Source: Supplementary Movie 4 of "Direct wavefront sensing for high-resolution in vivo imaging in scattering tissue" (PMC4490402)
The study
The authors measure how living mouse brain distorts light, using a near-infrared fluorescent "guide star" created inside the tissue, and apply a corrective shape to a deformable mirror while imaging.

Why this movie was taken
It is part of the functional imaging tests. Two-photon time lapse, 400 µm below the pia in primary visual cortex of a living Thy1-GCaMP6s (line GP4.3) mouse. Neurons express the calcium sensor GCaMP6s (shown in grey, brighter when calcium rises). The guide star is the near-infrared protein iRFP713, expressed from a virus in some neurons. Left panel: AO OFF; right panel: AO ON, correction measured at the imaging location. Gratings drifting in eight directions were shown to the opposite eye, 5 s each (10 imaging frames), interleaved with 5 s of black screen; the sequence was run five times (800 frames, about 0.5 s each). The arrow-and-bars icon at top left presumably marks grating direction. The length of the scale bar is not stated for the movie (20 µm in the related figure).

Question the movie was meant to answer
What calcium activity is recorded during visual stimulation, where and when, and how do the recordings without and with AO compare?

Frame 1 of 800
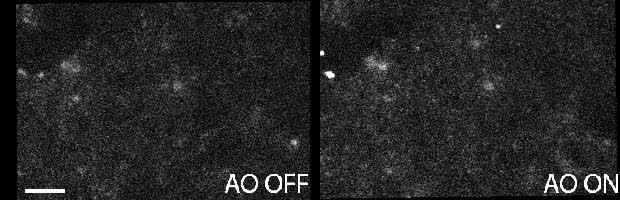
The tissue is living mouse primary visual cortex, 400 µm below the pia, near layer 4. In this line layer 4 cells themselves do not express the sensor (PMC4177405), so the labelled pyramidal somata probably belong to deep layer 2/3 or upper layer 5, embedded in a mesh of dendrites and axons that includes apical dendrites from below. Spikes open voltage-gated calcium channels, and synaptic input can add calcium locally in dendrites. GCaMP6s binds that calcium and brightens, rising over a few hundred milliseconds and decaying more slowly, so it reports activity as a smoothed trace. In other mouse V1 studies, many neurons respond best to one orientation or direction; the gratings will test which structures here do so, and whether correcting tissue aberration recovers signals otherwise blurred into the neuropil.

The network now looks mostly quiet: no grating icon is visible, and most neuropil stays near baseline, consistent with a black-screen interval. A few compact spots and one broader patch stand out, either active or simply rich in sensor. The dark, signal-poor area beside them may be a vessel or unlabelled cell. The two brightest AO spots, near that area, cannot be compared fairly: they sit at the border of the imaged field, where the uncorrected recording cuts one off and misses the other. A smaller spot elsewhere is brighter with AO, through sharper focus or, if the recordings were sequential, different activity.

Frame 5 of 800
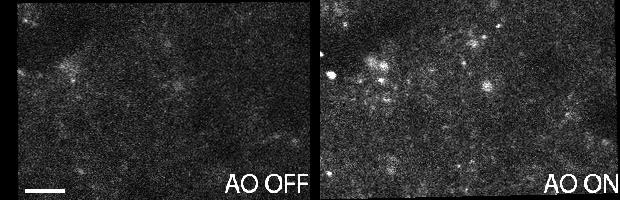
Scattered neuronal processes in the AO-corrected recording have raised their calcium over about 2 s. No grating icon is visible, so this is probably spontaneous activity, driven by recurrent and long-range input during black screen. Several compact spots below the bright patch and toward the upper middle brighten together, most clearly in the last second, and stay bright, while a rounder central structure strengthens more gradually. If the bar is 20 µm, most spots are too small for somata and are more likely dendrites in cross-section or axonal boutons. Their shared timing fits a brief rise in network activity, though a slight focal shift could also contribute.

Without AO, one spot flares and largely vanishes within about a second, and another fades near the opposite edge. Firing that simply stops can explain this: GCaMP6s signals in this mouse line halve in about 0.36 s on average in upper visual cortex (PMC4177405). The mismatched timing suggests the panels were recorded separately, so brightness differences at any moment mix optical correction with different ongoing activity.

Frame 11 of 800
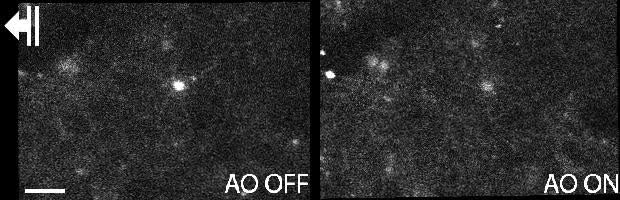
In the uncorrected recording, a neuronal structure near the centre undergoes a large calcium rise, probably from a burst of spikes. It is only modestly brighter about 1.5 s before the current frame, then becomes the brightest object there. A small spot and faint thin line beside it suggest a dendrite or axon. The leftward grating icon has just appeared, but GCaMP6s needs a few hundred milliseconds to rise, so this signal may have begun in darkness; repeats must test whether it is evoked. Near the opposite edge, another spot peaks and fades before the icon appears, fitting a spontaneous transient.

With AO, the matching central structure dims instead, supporting separate recordings. The scattered spots that brightened together mostly fade within 1–2 s, so their rise was brief, though focal drift remains possible. One spot beside the dark area stays intense, suggesting high sensor content or sustained calcium. The broad patch is two adjacent spots, easier to tell apart in a single AO frame; averaging the uncorrected frames shows the same pair, so correction here mainly lifts signal above noise rather than separating otherwise merged structures.

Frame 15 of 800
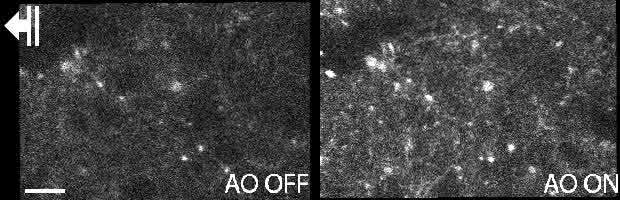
Visual drive now appears to recruit a scattered set of processes across the plane. About half a second after the grating icon appears, compact spots brighten at matching places in both recordings: a pair in the lower middle and others below the broad patch. Most hold their signal for the next 1.5 s, as expected if the grating, relayed from retina through thalamus to cortex, keeps driving spikes and synaptic calcium entry. The shared timing across apparently separate recordings favours an evoked response, although arousal or a focal shift at onset remains possible.

The central structure, by contrast, decays without AO while the grating continues, so its earlier burst was probably largely spontaneous; with AO it brightens.

With AO, the surrounding neuropil also rises and keeps building, revealing fine processes and many small spots that are weak or invisible without correction. Sharper excitation probably recovers these small sources, but trial-to-trial differences may contribute.

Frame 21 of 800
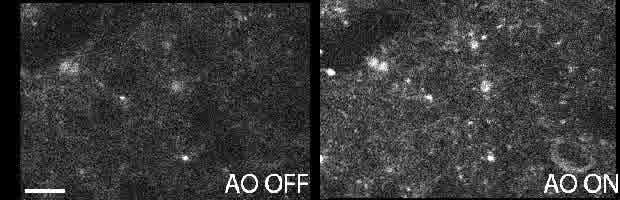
The cortex's response to this grating is narrowing, while one neuron joins late. With AO, a cell body in the lower right part of the field, near the lower edge, lights up as a hollow ring, because GCaMP6s fills the cytoplasm but is largely excluded from the nucleus. The ring emerges about 2.5 s after visible onset, peaks in the last second of stimulation and is dimmer but still present after the icon disappears. Continued spiking would explain the build-up, and slowing or ended firing with calcium clearance is enough to explain the drop, which is not too steep for the sensor in this line. No ring appears at the matching place without AO, through blur or a different response on that trial.

Other processes fade before the grating ends: in both recordings, one of the lower pair and the spots just above the broad patch dim, while the pair's other member stays bright. This shared pattern suggests a transient onset response, with adaptation or inhibition curbing later firing. The AO-resolved neuropil also quiets, though several upper-middle spots strengthen after offset, possibly spontaneously.

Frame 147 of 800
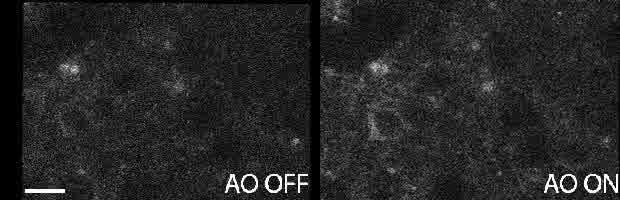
A different, smaller set of neurons has just answered a different grating, drifting down and to the right, and has now returned close to rest. Two somata, near-silent in the preceding darkness, light up as cytoplasmic rings at matching places in both recordings. This favours visually driven spiking, and the weak response of the earlier spots and lower-right soma hints at direction tuning, which repeats must confirm. The lower cell, just below the bright patch, also lit up in both recordings during downward drift about 20 s earlier, so its tuning may span neighbouring directions.

The dynamics differ. Without AO, both cells respond within about a second and fade while the grating continues, as adaptation or inhibition could produce. With AO, the upper cell responds early, but the lower builds for several seconds; both stay bright into the first half-second or so after offset, then fall sharply, probably as firing stops and calcium is cleared. Optics alone would not reorder these responses, so the trials probably differ.

AO also resolves a thin neurite leading toward the upper soma, active alongside it; without AO only faint fragments show. Since rings are visible without AO, blur alone now seems a weaker explanation for the ring missing earlier.

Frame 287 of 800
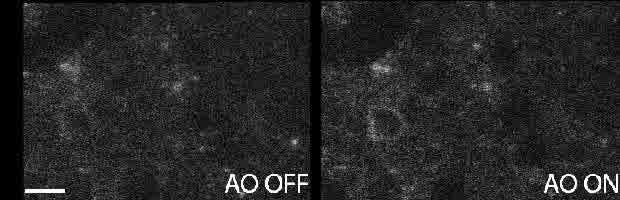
The cortex is settling again after an upward-drifting grating, which drew in another combination of cells. The lower-right soma that joined late during the leftward grating answers here in both recordings, now visible without AO too. It rises within about a second of onset, keeps building with AO, and is lost into the background about 2 s after offset. A process at the lower edge brightens at onset and holds until the grating ends, so both are probably visually driven.

The lower cell of the earlier down-and-right pair, below the bright patch, is less tied to this stimulus. With AO, its cytoplasmic ring flares in darkness just before the grating, dims, then strengthens again in mid-stimulation; the first rise is spontaneous, and whether the second is evoked is unclear. It remains only faintly visible now. An adjacent soma lights for a few seconds from onset, a response AO separates clearly but the uncorrected recording does not show.

Without AO, the patch flares mid-grating but drops within a second. GCaMP6s can fall that fast in this line, but most of the field also dims in the same frame and recovers in the next one examined, so brief focal motion probably contributes.

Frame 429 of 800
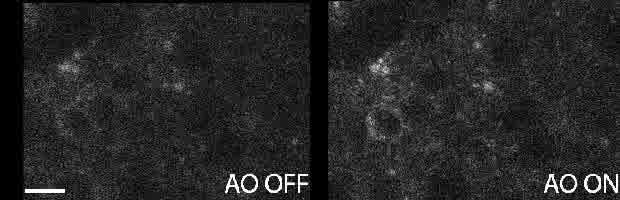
The cortex is again near rest after a downward-drifting grating that recruited a strong, mixed response. The lower-edge process begins to brighten in the first half-second of stimulation in both recordings and stays bright until offset. As it was also active during upward drift, it may be tuned to orientation rather than direction.

A neuron to the lower right of the soma below the bright patch joins within 1–2 s, slightly later with AO. Its calcium persists at offset and is lost about 2 s later, as expected when firing stops and calcium is cleared. AO resolves a thin neurite beside it, probably its dendrite, and reveals widespread neuropil activity. The upper soma of the down-and-right pair also reaches a weak ring, plain with AO and faint without, so downward motion drives it only slightly. The central structure flares mid-grating only with AO, so trial variability probably contributes.

The soma below the bright patch strengthens twice during the grating with AO, and again in darkness about 3 s after it; without AO it rises only modestly. The burst in darkness supports spontaneous activity added to any visual drive.

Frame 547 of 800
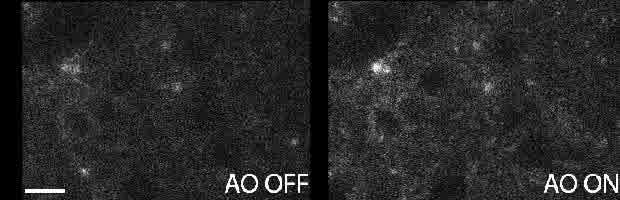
The cortex is quieting after a grating drifting down and to the left, which drew in mainly small processes and no clearly bright soma. With AO, one spot in the lower middle is active near onset, neighbours join over about 2 s, and another follows toward the lower edge; they dim late in stimulation and are mostly gone by about a second after offset. Without AO, matching spots appear only faintly, and late. Their shared location favours visually driven dendrites or axonal boutons, with blur diluting such small sources, though weaker activity on that trial may contribute.

The soma below the bright patch instead peaks in darkness before onset and fades during the grating, so this direction probably does not drive it.

A spot near the opposite edge is also bright in both recordings during darkness, so coincident timing alone does not prove an evoked response. After offset, upper-middle spots flare in both recordings and vanish within about a second, perhaps offset-driven or spontaneous; such a short event is within the sensor's speed in this line.

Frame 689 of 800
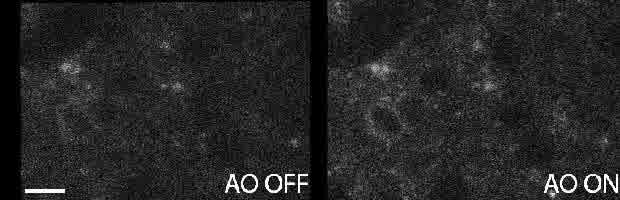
The soma below the bright patch has fired a strong burst with AO, again beginning in darkness. Its cytoplasm is bright about a second before a rightward grating, peaks near onset and falls almost to baseline within about 3 s while the grating continues. Neighbouring spots stay sharp, so ended firing and calcium clearance explain this better than focal motion. About 30 s earlier the same cell answered the down-and-right grating in both recordings, so it combines visual drive with spontaneous firing. At the peak, short processes light up where they leave the soma, probably dendrites invaded by back-propagating spikes, although the one curving over the adjacent soma could be that cell's rim. No such burst appears without AO, again suggesting separate trials.

The visual response is distinct. Within about 1.5 s, the bright patch, spots near it and a lower-middle process brighten in both recordings, more clearly with AO. The lower-middle process outlasts offset, but is lost within about 2 s. Similar sites answered the leftward grating, consistent with orientation tuning. The plane is now near rest.

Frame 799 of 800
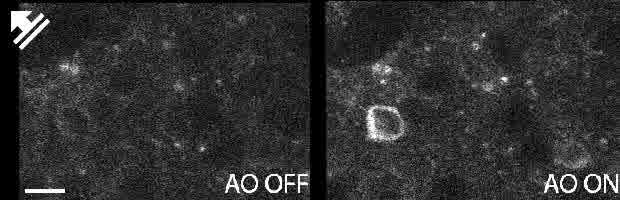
The two neurons tuned to down-and-right motion fire strongly to it again in both recordings. They have now done so on all five presentations, so visually tuned spiking is far likelier than coincidence. The lower cell, below the bright patch, thus has a strong visual drive on top of the bursts it fires in darkness. Both cells are still bright just after offset and fade over about 1.5–2 s as calcium is cleared, while the nearby patch persists. AO shows a neurite reaching the upper soma; on this trial the rings and dark nuclei are plain without correction too.

The opposite grating now recruits lower-middle spots in both recordings within 1–2 s, with many more fine processes resolved by AO. The lower-right soma also answers within about a second, clearly with AO and weakly without, as it did to leftward and upward motion, so it is broadly tuned. The upper soma stays quiet, suggesting direction preference. With AO, the soma below the patch peaks about 3 s after onset and begins to dim. Without AO it stays faint, although its response to the previous grating was plain there. It rose to this direction on four of five AO trials but on almost none without, so a difference in brain state or imaged plane is likelier than blur.

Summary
Retinal drive reaches visual cortex through the thalamus. There, spikes and synaptic input admit calcium, which GCaMP6s reports as smoothed, slowly decaying brightness. Activity was sparse and changed with grating direction. Leftward motion, from 5 s, recruited scattered processes and, with AO, widespread neuropil by 7 s; some faded before offset, and a lower-right soma joined late. Down-and-right motion, first at 65–70 s, drove two somata in both recordings on all five presentations (the last near 385–390 s). A lower-edge process answered upward and downward motion, again on all five, as expected for orientation tuning; the lower-right soma answered leftward, upward and up-left motion, most reliably with AO. Small processes answered other directions, including down-left (265–270 s). After offset, the evoked somata fell to about a third within 1.5 s and a tenth within 2.5 s, as firing probably stopped and calcium was cleared. Spontaneous activity ran throughout: with AO, the soma below the bright patch also burst in darkness, notably just before rightward motion near 335 s. Most one-second losses need no focal motion, as GCaMP6s in this line halves in about 0.36 s (PMC4177405).

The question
Largely answered for where and when. Somata, neurites and small spots show calcium rises, often within 0.5–2 s of grating onset, although some build for several seconds. Five-repeat responses of the two somata and the lower-edge process are the best evidence for visual drive. AO raises contrast and reveals neurites and small spots (frames 15, 147 and 799). The upper soma's mean response was about 2.4 times larger with AO, whereas the bright lower-edge process gained almost nothing. Large active somata, with dark nuclei, can still be seen uncorrected. These ratios assume equal display scaling and ignore clipping of the brightest pixels. The recordings were very probably separate: the panels' signals rise and fall together during gratings but correlate little in darkness. AO gain is therefore still mixed with different activity.

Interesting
1. The soma below the bright patch fires both in darkness and to down-and-right motion, but its bursts late in darkness are almost confined to the AO recording (nine sampled frames against one). Brain state may set its excitability, or the planes may differ. I am confident of the mixed activity, but not of its cause. Recording pupil size and running while alternating AO on and off would test this.

2. Responses to one direction differ in time: some processes fade during the grating while somata build late, and the lower soma's course differed between recordings. Adaptation, inhibition or recurrent recruitment could explain this. Confidence is moderate, because focus may shift. Faster imaging with a calcium-insensitive reference, then silencing of chosen interneurons, would separate these causes.

3. The first grating of the AO recording evoked the largest neuropil rise of all 40 presentations, well above later leftward trials, so direction tuning alone does not explain it. The same holds in the AO panel of the companion movie at 500 µm, though neither uncorrected panel shows it so clearly. Novelty or arousal at the start of a session could enhance it. I am moderately confident of the pattern, and less so of its cause. Randomising direction order while tracking pupil size would test it.

